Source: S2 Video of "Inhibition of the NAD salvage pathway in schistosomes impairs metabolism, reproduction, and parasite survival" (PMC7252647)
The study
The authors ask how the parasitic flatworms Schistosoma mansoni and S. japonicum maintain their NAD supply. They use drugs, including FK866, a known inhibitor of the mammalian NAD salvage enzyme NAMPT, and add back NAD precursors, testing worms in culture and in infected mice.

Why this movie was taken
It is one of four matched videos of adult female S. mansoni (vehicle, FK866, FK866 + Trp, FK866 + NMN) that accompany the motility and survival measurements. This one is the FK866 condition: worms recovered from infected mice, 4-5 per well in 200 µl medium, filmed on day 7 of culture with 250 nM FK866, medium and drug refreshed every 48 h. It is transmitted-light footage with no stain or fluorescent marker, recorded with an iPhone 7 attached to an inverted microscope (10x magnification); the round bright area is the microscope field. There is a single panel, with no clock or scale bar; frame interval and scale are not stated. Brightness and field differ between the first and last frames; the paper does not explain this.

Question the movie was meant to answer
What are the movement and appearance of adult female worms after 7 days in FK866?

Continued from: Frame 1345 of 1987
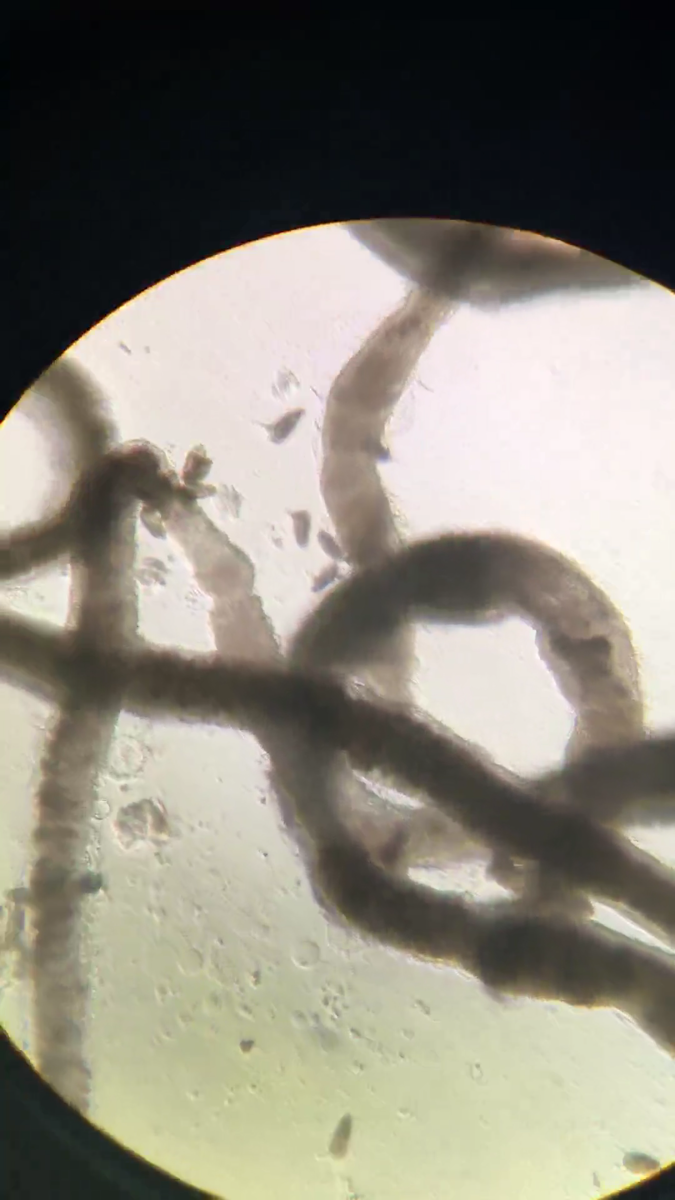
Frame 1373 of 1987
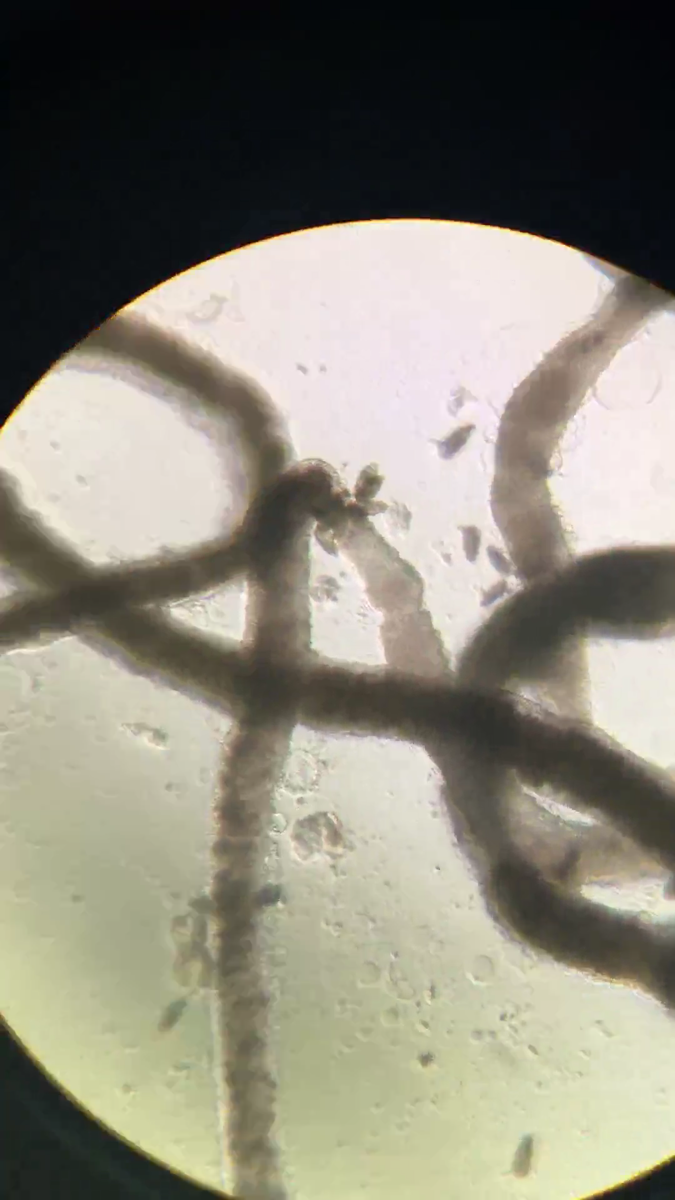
Most of the females' muscle stays quiet. The loop, the hairpin and the trunks crossing them keep their spacing from the loose eggs while the observer moves the well. The exception is again the first female. The dark knob on her pale limb slides from the margin onto the face of the limb, so the body is still rolling about its long axis, and the blurred trunk above draws away from the eggs, exposing more of the limb. This is probably local bending and twisting by body-wall muscle, because neighbouring eggs are not stirred, although the trunk lies out of focus near the field edge, so parallax could add to its shift. It supports the idea that this worm keeps some ATP and neuromuscular control.

A thin-walled ring beside the limb is visible again near the wisps, which fits a tegument bleb, though it may be free in the medium. The gut patch holds its shape until the loop carrying it leaves view, so gut stillness remains the better reading.

The arch and crossing trunk that come back into view stay dense and still. Rounded vesicles, a granular clump and eggs lie beside the crosswise-banded trunk, possibly shed tegument or gut material, though their source is not visible.

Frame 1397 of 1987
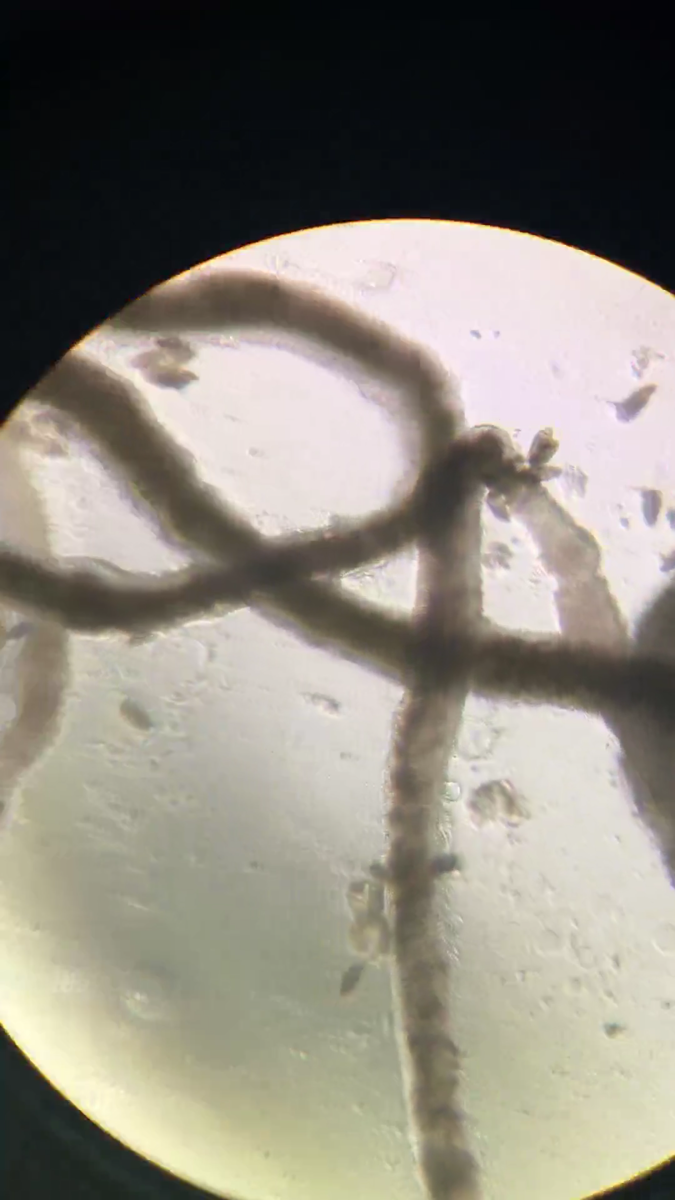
The females' body-wall muscle is quiet across this part of the group. The hairpin, the arch and the crossing trunks keep their spacing from the loose eggs and the granular clump while the observer moves the well. The waist in the pale limb running from the hairpin also holds its place and width, and the crosswise bands in the trunk below do not travel. Neither behaves like a contraction wave; held wrinkles or vitelline lobules fit better. The blurred trunk that drew away earlier is out of view, so whether it continues to bend is untested. Sparse, local movement separated by long stillness remains the best summary, probably reflecting limited ATP, though rest is possible.

The newly exposed dark trunk carries a thin, wavy translucent layer along one margin. It looks like tegument lifting off the underlying tissue, although a film of adhering material could look similar. Inside the arch, a clump of dark ovals may be more eggs, but blur hides any spine.

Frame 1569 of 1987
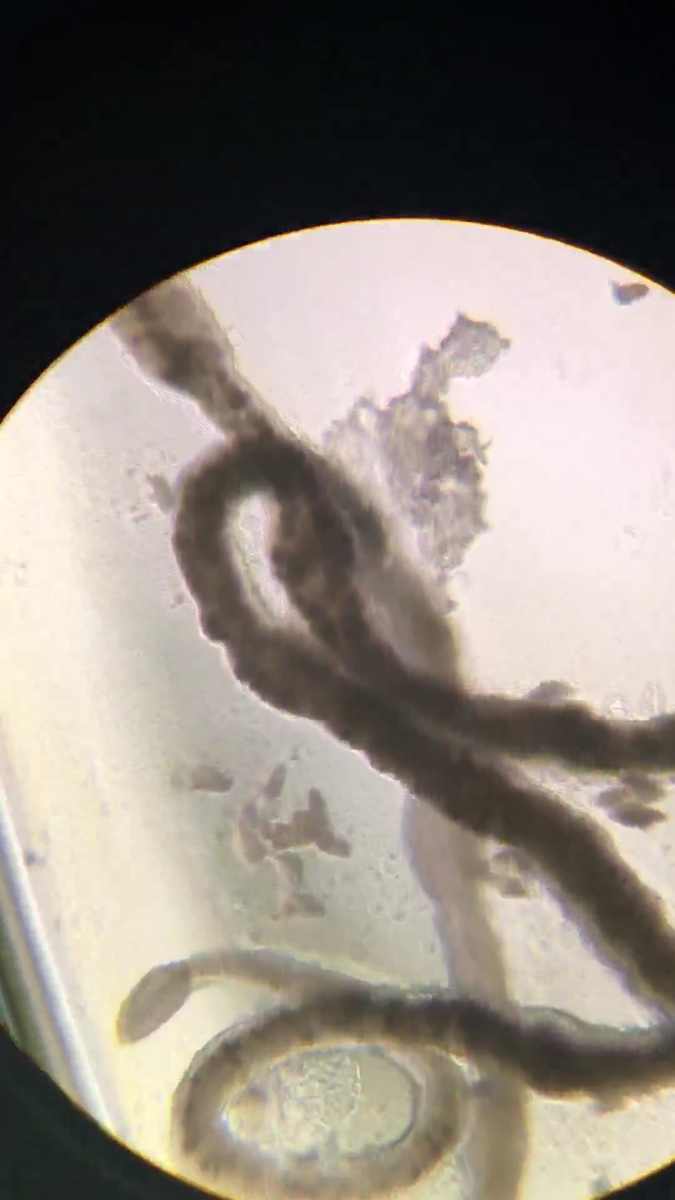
One female drives slow bending at a slender body end, probably the head, given its paddle-like tip, though no sucker opening resolves. Beside the coiled trunk, her neck first arches and the tip curls down while the coil stays put, so field movement does not explain it. The tip then swings outward and extends farther past the coil, beyond the shift shared by eggs and coil. This suggests that local muscle keeps some ATP and nervous control, supporting sparse, uneven motility over uniform paralysis.

The coil and crossing trunks keep their curves, so this bending does not spread into a body wave. As the observer moves on, the tight loop and the granular clump from the opening of the movie return with the same outlines, so that worm's posture has barely changed over most of the recording.

The wavy translucent layer travels with its dark trunk, which strengthens the case for attached, lifting tegument over loose film. Another pale body end tapers to a ragged tip with cloudy material beside it, possibly shed tissue or regurgitated gut contents. The granular material inside the coil and the clump near the tight loop could have a similar origin, but no release is visible.

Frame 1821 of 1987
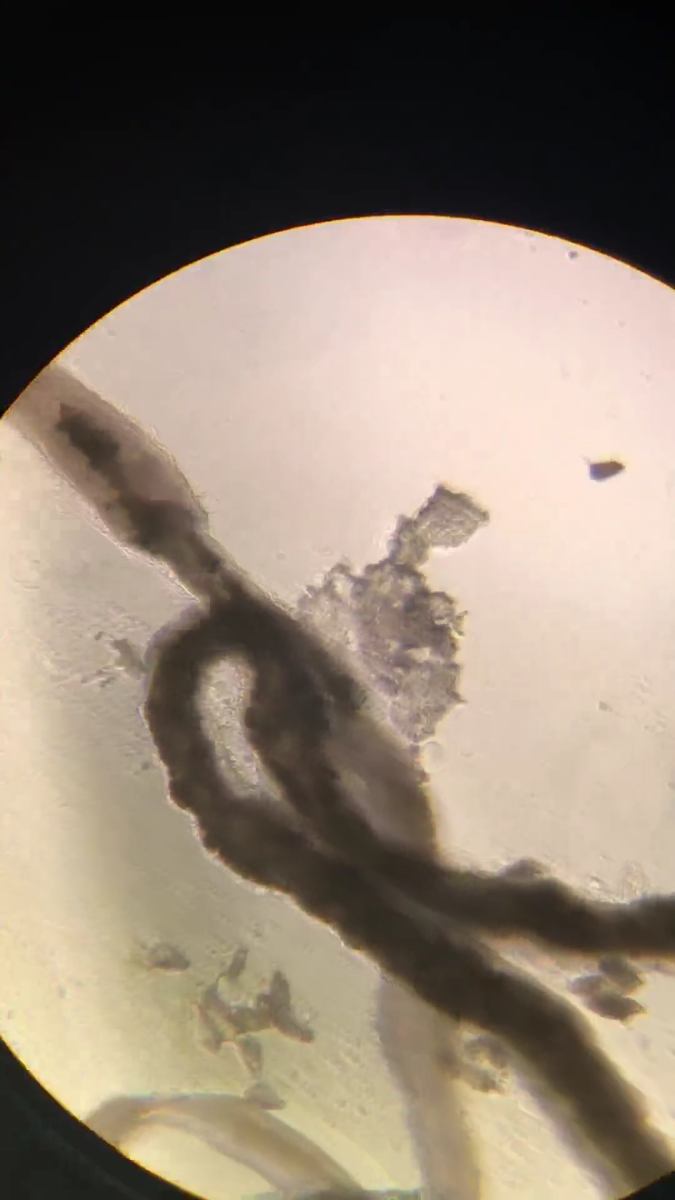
The small paddle-like body end, still probably a female's head, keeps working slowly. Her neck first lifts toward the loose eggs, the tip then settles back partway, and the neck finishes arched beside the lowest egg with its tip no longer visible at the field edge. The eggs and nearby coil keep their spacing, so local body-wall muscle is the likelier cause than drift. Reversing direction requires relaxation as well as contraction, which supports some remaining ATP and nervous control, though the movement never becomes a wave.

The neighbouring worm's muscle stays quiet. Her tight loop, last watched at the start of the movie, holds its curve and rough margin. In the pale body meeting it, the irregular dark gut patch, probably haemozoin, and the waist below match their opening shapes and positions to within a small fraction of a body width. Gut stillness here therefore spans almost the whole recording, although movement that reversed while she was out of view cannot be excluded.

Round vesicles persist in the gap of the loop and beside the granular clump. They fit shed tegument, but neither they nor the clump visibly grow, and the clump has the outline it had at the start, so active shedding is not shown.

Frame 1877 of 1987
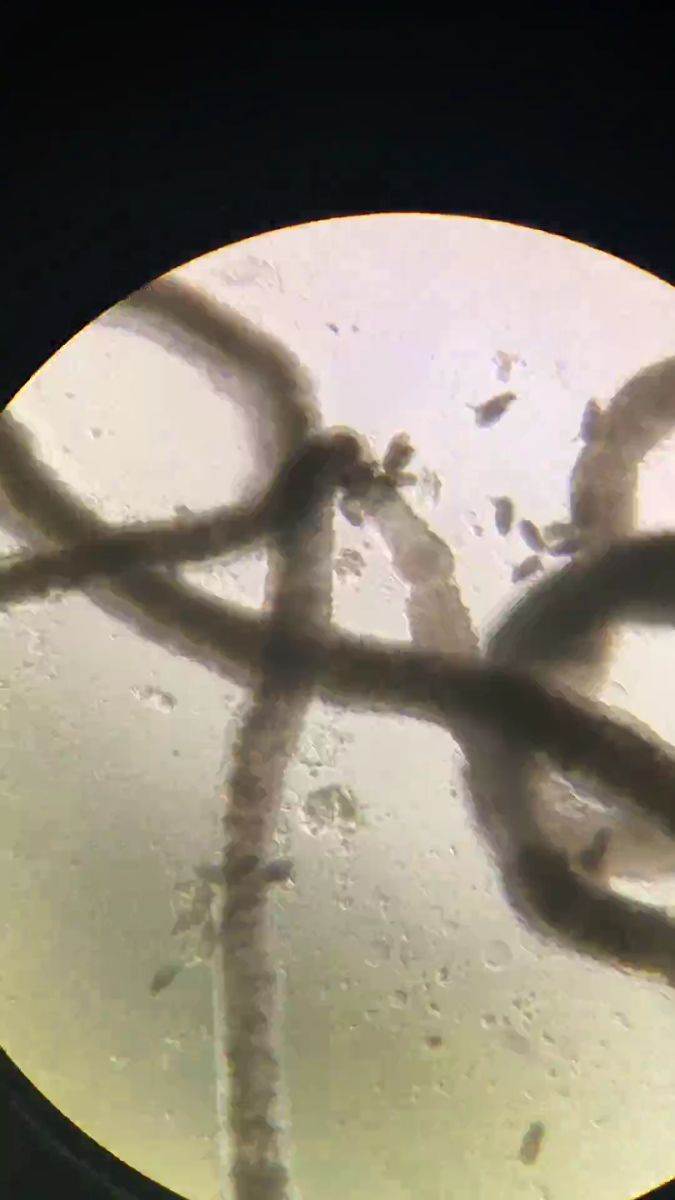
The females' body-wall muscle is quiet along this stretch: while the observer holds still and then moves on, the arch, the trunk crossings and the egg-bearing sharp bend all keep their spacing. The bend is probably the one described at frame 405. If so, its similar posture on return suggests little lasting movement here, though short twitches in between could have been missed. The bending head is out of view, so its activity is untested.

The pale limb beyond the bend still has a ragged margin, a fixed constriction and little dark content, which fits damaged or poorly filled tissue better than a passing contraction. The long upright limb has a crosswise-banded core inside a clearer rim. This could be swollen or lifting tegument around wrinkled or lobular tissue, but normal body wall seen edge-on is possible. Wisps beside the arch stay in place, consistent with shed surface material, and no active shedding is visible.

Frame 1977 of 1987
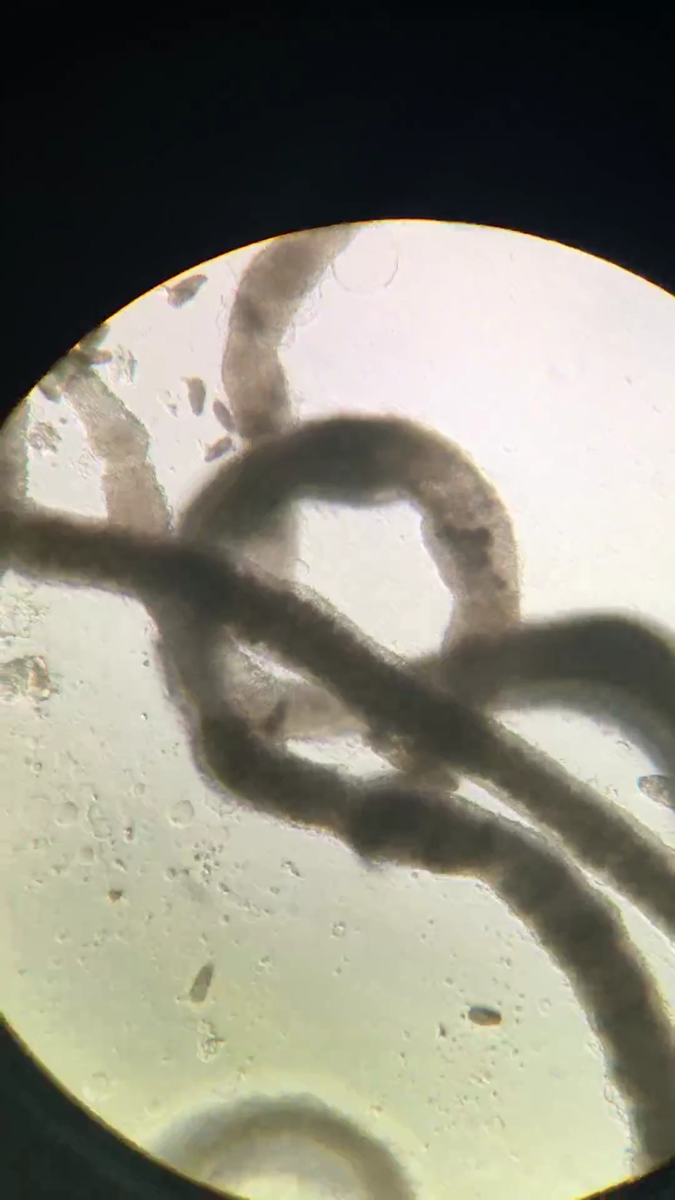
Most of the females' musculature and the visible gut end the movie inactive. Once the observer stops moving the well, the loop, crossing trunks and loose eggs keep their spacing. The swelling and crosswise bands of the lower trunk do not travel, so they are not a contraction wave. In the loop, the angular dark patch, probably haemozoin, holds its place. This is the loop seen around frames 605 and 1321, and its patch still lies in nearly the same position, with only a modest change of outline that rotation or focus could produce. The first female's pale limb may become slightly more upright, but too near the field edge to call it bending with confidence.

A thin-walled round outline is visible again beside this limb, along with fine wisps, though its attachment is unproven.

Overall, these day-7 females show sparse movement, mostly local bending, with one stronger bout in the first female, and a frayed surface. This fits NAD and ATP shortage, but neither was measured here.

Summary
Adult female schistosomes move with body-wall muscle, feed through a gut that stores haemozoin, and rely on a living tegument. All three need ATP, and so NAD, which FK866 is intended to deplete. From frames 1–525 the trunks held their bends as the observer moved the well. One female then proved active. Her pale limb swung down beside the eggs (533–573), her loop lifted and a thickened contraction front ran up her trunk (645–773), and a narrowing formed near her free end as the tip swung across (about 930–965). When next seen she had changed posture, and her limb rolled (1321–1373). A probable head bent both ways (1461–1821). The other bodies barely moved: the tight loop of frame 1 had the same posture at 1821. Haemozoin was equally still, with one patch unchanged between 1 and 1821 and another in nearly the same place from 605 to 1977. Frayed margins and vesicles persisted throughout.

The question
After seven days in FK866, most of the visible body length is immobile, but the worms are not all paralysed. One female still bends and passes a contraction along her body (533–965, 1321–1373), and a probable head works slowly (1461–1821). The bodies remain intact and dense in places, but their margins are patchily frayed, with wisps and probable tegument blebs (1, 645, 1301, 1397). The matched vehicle movie shows heads that repeatedly stretch and bend, and smooth body margins. In short windows with a steady field, parts of the image moved independently in 17 of 23 vehicle windows, against 5 of 26 here. That supports reduced motility and surface damage under FK866, although each is a single well, the observer chose where to look, and there is no time scale. Attribution to NAD loss needs the NMN rescue and a measurement of NAD.

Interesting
Spined eggs lie around the worms (605, 1321, 1397). I am confident that they are eggs, so these females laid at some time, but nothing shows when laying stopped relative to the loss of movement. Females taken from their host shrink and lose vitelline cells in ordinary culture too (PMC3283563), so pale regions need not be a drug effect. Daily egg counts beside vehicle worms would separate the two.

Surface damage is patchy: wisps and vesicles border some limbs, while others are smoother (645, 1301, 1397). The vehicle worms' smooth margins make ordinary culture wear a less likely cause. I am fairly sure of the damage but unsure whether energy failure causes it. Electron microscopy and a membrane-impermeant dye would test it.

Motility differs sharply between bodies: one female passes a contraction along her trunk while her neighbours keep their postures almost throughout. Worms may run out of NAD at different times, or simply rest for different periods; confidence is low. Fixed-view time-lapse of single worms, with NAD and ATP measured afterwards, would link gut and body movement to energy state.

